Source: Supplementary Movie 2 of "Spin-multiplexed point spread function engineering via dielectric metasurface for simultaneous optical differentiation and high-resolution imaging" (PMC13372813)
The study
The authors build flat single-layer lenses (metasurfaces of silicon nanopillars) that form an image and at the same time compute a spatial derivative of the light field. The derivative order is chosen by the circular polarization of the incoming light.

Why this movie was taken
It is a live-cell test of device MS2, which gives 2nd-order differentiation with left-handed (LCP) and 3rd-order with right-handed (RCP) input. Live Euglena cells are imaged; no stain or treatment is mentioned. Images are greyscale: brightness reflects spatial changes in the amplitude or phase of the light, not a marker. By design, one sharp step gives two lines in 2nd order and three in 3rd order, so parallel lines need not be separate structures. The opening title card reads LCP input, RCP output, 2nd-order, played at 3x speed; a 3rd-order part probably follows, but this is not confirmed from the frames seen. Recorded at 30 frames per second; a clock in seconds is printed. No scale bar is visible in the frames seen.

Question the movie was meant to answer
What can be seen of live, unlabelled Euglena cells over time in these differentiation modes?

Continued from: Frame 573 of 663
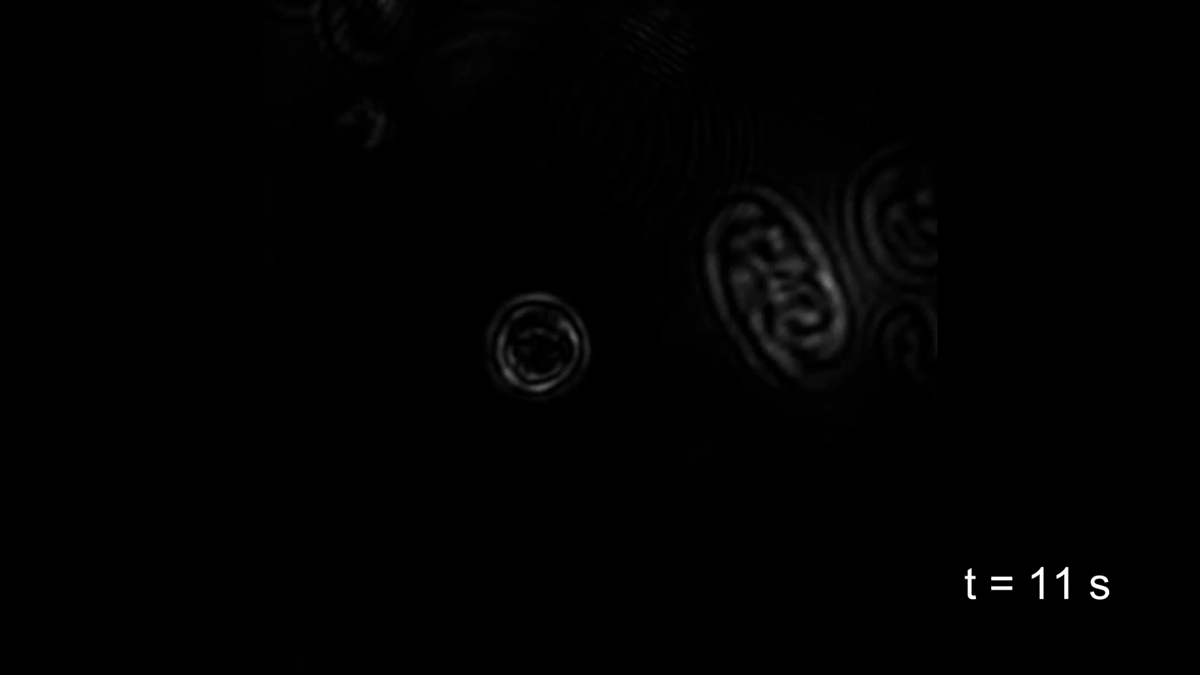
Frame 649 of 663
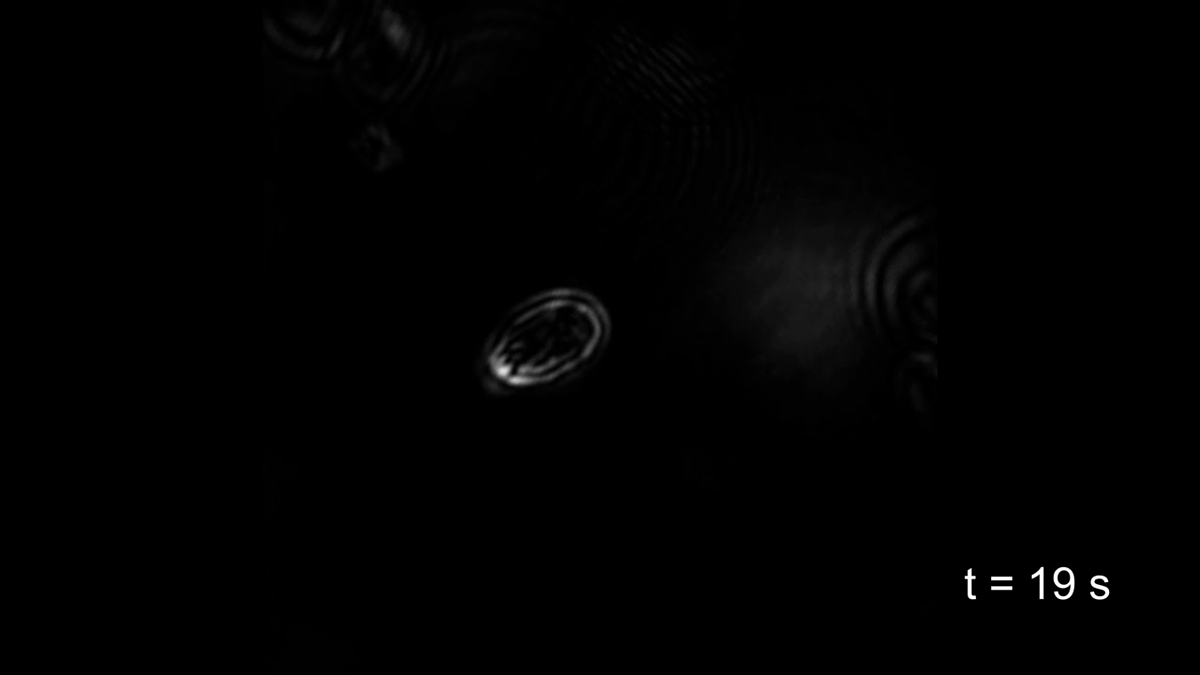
The sharp Euglena cell reverses its rounding and stretches out again, so its pellicle can cycle between shapes in this part too. It stays nearly circular until about 13 s, lengthens mostly between 13 and 15 s, and has settled into a tilted oval by about 17 to 19 s. It narrows by roughly a sixth as it lengthens, which fits pellicle strips sliding around a fixed volume and weakens the end-on tipping alternative; a turning, flattened cell is not excluded.

Both ends take part, one after the other. The end with returning strong contrast pushes outward first, until about 14.5 s, and the opposite end then extends until about 18 s. That sequence weakens the idea that the bright end is fixed to a surface. The contrast probably comes from plastids or granules gathering there or coming back into focus. The faint mark just beyond it may be diffraction, so it does not establish a flagellum.

The swimmer swings its axis over a second time as it leaves, which supports the rolling, helical reading, and is gone by about 12.5 s, shortly before the lengthening. Its passage could have stimulated the cell, but one coincidence cannot show that. The edge cells keep drifting together, while the oval largely does not.

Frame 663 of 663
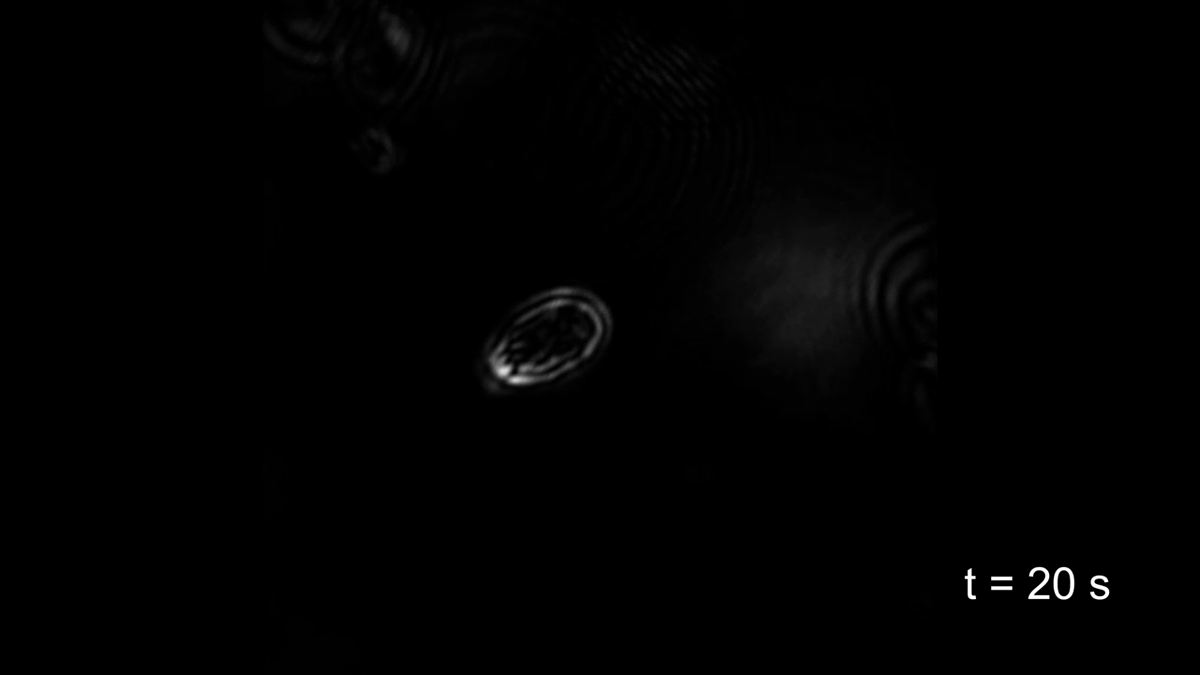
The sharp Euglena cell rests between shape changes: it keeps its tilted oval through the last second or so, with no new rounding, stretching or travel. Its specks and the strong contrast at its narrow end also keep nearly the same arrangement. A swimmer rolling about once per second should have scrambled that pattern, so this cell is probably not rolling. Its pellicle strips have apparently stopped sliding, and the steady pattern makes fast cytoplasmic movement unlikely during this pause. The edge cells barely shift.

The second part therefore ends after one rounding and re-lengthening in about 20 s, whereas the first part's oval rounded three times, with about 7 s between its longest moments. Different individuals or conditions could explain that, and the derivative order need not. Metaboly-like cycling was followed in both modes without stain, but no flagellum or contractile-vacuole cycle was identified, and what triggers the shape changes remains open.

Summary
Euglena is wrapped in a pellicle of protein strips which, from other work, slide over a microtubule-backed layer to reshape the cell (metaboly), while a flagellum pulls the rolling cell forward. Both kinds of behaviour appear here, the first probably and the second clearly.

In the 2nd-order part (0–20 s), a spindle-shaped cell swam out within 0.8 s. An oval cell was longest near 2, 9.5 and 16.5 s and rounded three times, each time mostly within about a second, then began to lengthen again. Its width rose as its length fell, broadly as expected for a fixed volume. A large cell entered at 6–7 s and rolled about once per second, matching the known roll of Euglena gracilis (PMC11588070). A second crossed two small bodies at 15 s and probably pressed them together; this was not division. Small, fast round swimmers, perhaps not Euglena, crossed in the first second, at 4–6 s and at 18.6–20 s.

In the 3rd-order part (new clock, possibly different cells), one oval rounded slowly and then quickly until about 10.5 s, lengthened mainly at 13–15 s, then rested until 20 s. A small swimmer passed it at 4 s, and a large one at 11 s, swinging its axis while the edge cells barely moved.

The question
The movie answers this partly. Without stain, cell outlines, internal granular patterns, swimming, rolling and shape change can be followed in both modes. Frames 155 and 455 show the outlines and specks; frames 155–363 show repeated shape changes in 2nd order; frames 255–303 show a rolling cell; frames 455–649 show one cycle in 3rd order; and frames 565–579 show the large swimmer. Nested outlines are expected from the differentiation, so they do not reveal extra layers.

Plastids, paramylon, nucleus, flagellum and contractile vacuole could not be identified. Cells at other depths are hazy. The modes cannot be compared fairly, because the cells may differ and no ordinary image of the same cells is shown. The paper's Movie S1 shows a different Euglena in an ordinary image rounding up and stretching again within a few seconds, so such changes are not products of the differentiation.

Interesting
Shape-change tempo differs: a cycle of about 7 s in one part, but a single cycle of nearly 20 s in the other. Fast shortening recurs in both, and the first oval lengthened more slowly than it shortened. This could reflect individual differences, confinement or light. With one clear cell per part, confidence is low. Many cells should be followed in chambers of different depths and under different light intensities.

The 3rd-order oval deforms unevenly. At first its bright end shifts little while the other end retracts, but in re-lengthening the bright end moves first and the other follows (frames 455–649). Simple attachment of one end is therefore doubtful; sliding may spread unevenly along the pellicle. I am moderately confident of the sequence, but not of its cause. Labelled pellicle strips would show where sliding occurs.

A swimmer passes the rounded cell, which begins to lengthen one to two seconds later. Local flow might prompt the change, but coincidence is at least as likely, and the earlier rounding began before any swimmer came near in focus. Repeated micropipette flow pulses, compared with unstimulated cells, would test this.

